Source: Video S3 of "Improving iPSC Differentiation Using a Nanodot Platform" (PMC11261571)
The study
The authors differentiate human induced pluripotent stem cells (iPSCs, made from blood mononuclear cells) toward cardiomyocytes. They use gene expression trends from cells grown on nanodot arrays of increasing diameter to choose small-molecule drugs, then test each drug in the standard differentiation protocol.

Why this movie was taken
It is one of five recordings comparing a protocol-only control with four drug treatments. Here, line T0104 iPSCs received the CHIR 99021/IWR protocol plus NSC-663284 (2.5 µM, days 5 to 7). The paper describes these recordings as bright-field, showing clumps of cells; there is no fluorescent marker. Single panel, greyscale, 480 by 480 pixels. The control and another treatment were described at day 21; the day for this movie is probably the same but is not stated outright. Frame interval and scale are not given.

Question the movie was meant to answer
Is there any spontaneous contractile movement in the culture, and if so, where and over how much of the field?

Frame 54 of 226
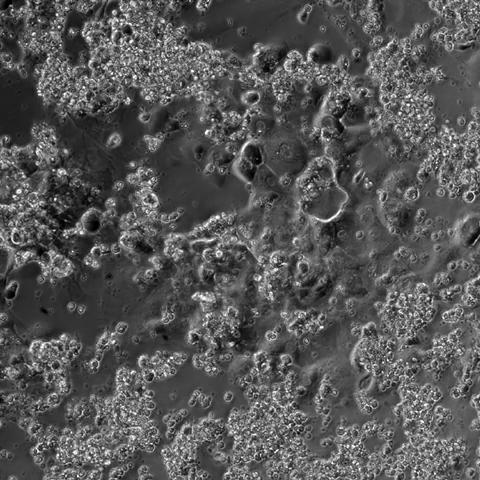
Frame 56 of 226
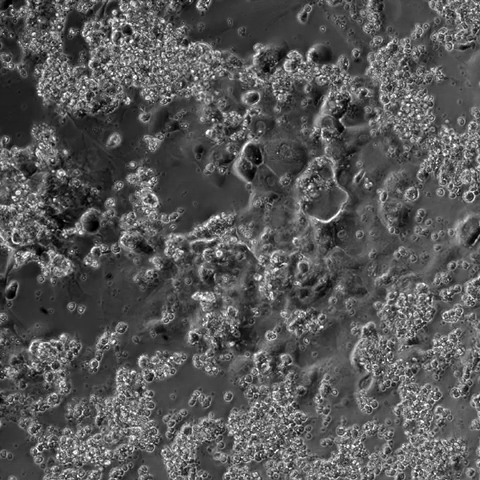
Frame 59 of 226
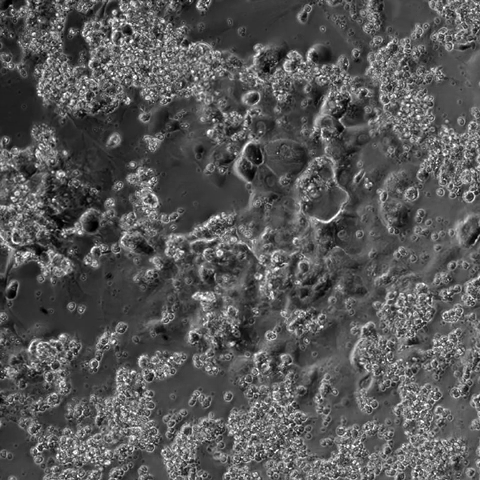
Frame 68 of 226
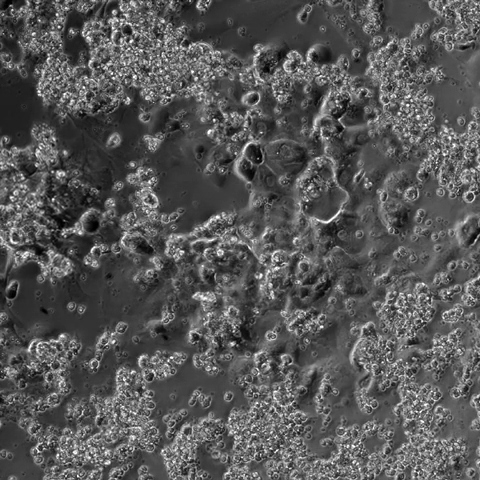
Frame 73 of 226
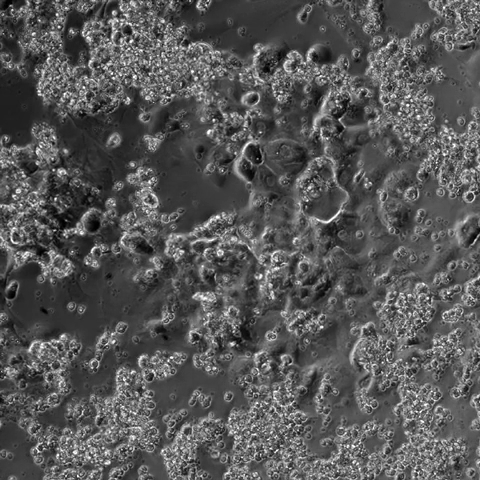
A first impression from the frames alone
Activation seems to reach the central patch from more than one side, in the same order on both beats. The left-hand clump leads and the centre follows by one to two frames in both contractions. Within the central patch the right-hand part starts before the middle, and the tissue closes in on itself instead of being dragged toward the left. A single wave crossing from left to right would reach the right-hand part last. Inference: activation arrives by two routes, either from a source outside the field or through a looped path of thin conducting cells, and meets near the flattened cell. The alternative is one activation time with different mechanical lags, because heavily loaded tissue shows movement later. The repeat makes two chance-timed pacemakers less likely, but two beats are few.

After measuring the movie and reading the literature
Uneven heart-cell twitch may mimic two-way wave
In one film with two beats, patches of heart-like cells twitch in nearly the same order each time, but that order can largely arise from patches that pull at different speeds, so it does not show that the electrical signal arrived from two sides.

The decisive test, imaging voltage or calcium, cannot be run on this file. What follows is motion only, from one field and two beats.

The reader saw a real pattern. The culture beats from frames 53 and 135, and the spatial order of movement repeats (Spearman 0.86-0.93). The left clump leads. Right-hand sites shorten before three middle sites in 10 of 12 and 11 of 12 pairs at the 20% level, and 11 and 12 of 12 at 50%. The centre is not just dragged: it has its own shortening foci. Against the description, a fourth middle site (190,275) precedes every right-hand site in both beats, the apparently latest area is a balance point that first moves backwards, and the right-hand lead shifts by about a frame between beats.

Does this need two routes? I gave a synthetic field one shared onset and only the measured local rise times. It reproduced the order of sites (rho 0.84-0.89) and the right-before-middle relation in all 12 pairs. Patches that shorten more slowly simply cross a threshold later. The model is not complete: its rise times come from this same movie, its lags are too short (0.6 frame, or 1.2-1.3 after encoding, where the movie shows 1.9-2.1), and after compression its order match drops to 0.44-0.56. Rise time explains only a quarter to a third of timing variance. So a real delay of about a frame from left to middle may exist, by an unknown route.

Compression matters at this scale: perfectly simultaneous motion, re-encoded, yields false lags of up to 1.5 frames in the weakly moving large right cell. That cell cannot bear the argument.

Better supported, though on few beats, is a shared rhythm: one 82-frame interval across the field, and no third beat by frame 226 at any of 14 sites. Its cause, electrical or mechanical, is untested. Repeatable timing maps also occur in 3 of 4 other movies (carmofur, KPT-330, control), but not in non-beating BRD K98, so the repeat is not peculiar to NSC-663284. Two-sided entry was not tested in those movies.

The source text, supplement and figures 2, 5, 6, 7 and 9 report only that a larger area beat and show no beat order. The nearest known result, PMC7511828, recorded one-way excitation with contraction starting at multiple sites, which is the reader's own alternative demonstrated. I put two-sided or looped activation at about 10%: possible, not shown.

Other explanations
1) A single left-first wave on a sparse or winding path, plus mechanical lag: about 22%. For: left, then C1, then C2; left-to-U1 lag exceeds the shared-onset model. Against: beyond x=150, position hardly predicts timing (R2 0.02-0.09), and right sites precede U1 and U2 in 8 of 8 pairs in each beat.
2) Two-sided or looped entry meeting near the flat cell: about 10%. For: right before C2/U1/U2 in 10-12 of 12 pairs; right-clump displacement leads centre-right by 1.0 and 1.4 frames, v 0-0.2 and occasionally reversed in simultaneous controls. Against: the same order comes out of shared onset with local rise times; C1 precedes the right sites in 8 of 8 site-beat pairs; the right-hand lead shifts by about a frame between beats.
3) Order wholly a codec artefact: about 2%. For: false lags repeat in part. Against: timing lags of 2 frames in strongly moving tissue.
4) Unlinked pacemakers coinciding: about 1%, given the shared interval and shared silence, though only two beats exist.
5) Passive dragging of the centre by the left clump: excluded as the main cause by local shortening and by vectors pointing away from the clump. Mechanical triggering of one patch by another is a variant of the shared trigger and is untested.

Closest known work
Nearest, opened by passage: PMC7511828. In hiPSC-cardiomyocyte sheets on electrode arrays, spontaneous excitation ran one way while contraction started at multiple sites with varying excitation-contraction intervals; contraction order did not necessarily follow excitation order, and the central region may be passively stretched. Same: multi-site contraction onset. Differs: confluent sheet, electrical recording. Left as new here: only that a similar mismatch-prone pattern repeats in two beats of sparse clumps.
PMC3123623 (opened by passage): cardiomyocytes linked by one or two fibroblasts synchronise with delays of about 1-11 ms; shows that non-muscle bridges can conduct. Differs: pairs of cells.
Not opened, search abstracts only: PMC6062105 (heterogeneity-induced slowing and wavefront collision), PMC8178324 (cluster synchronisation), PMC8313529 (mechanical communication between spheroids).

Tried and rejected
Displacement onset as activation time: rejected, neighbouring pulls create false late times. Plane-wave fit: R2 0.16-0.29 overall, 0.02-0.09 beyond x=150. Rise time as the complete account: R2 0.20-0.31 and lags too small in the forward model. Codec as the complete account: lags too small in strongly moving tissue. First-changed-block timing: the centre changes in the same coded frame as the left in beat 1 (53) but one frame later in beat 2 (136 v 135), so not stable. Extrapolated onsets span about 1.6 frames at 13 sites and do not resolve order; the fourteenth, low site (340,370) is late (about 55.4) in both beats, but comparably late after encoding in the forward model. Site C4 is noisy in beat 1. Re-encoding only approximates the unknown original codec. Searches on mechanical onset and NSC-663284 gave nothing closer.

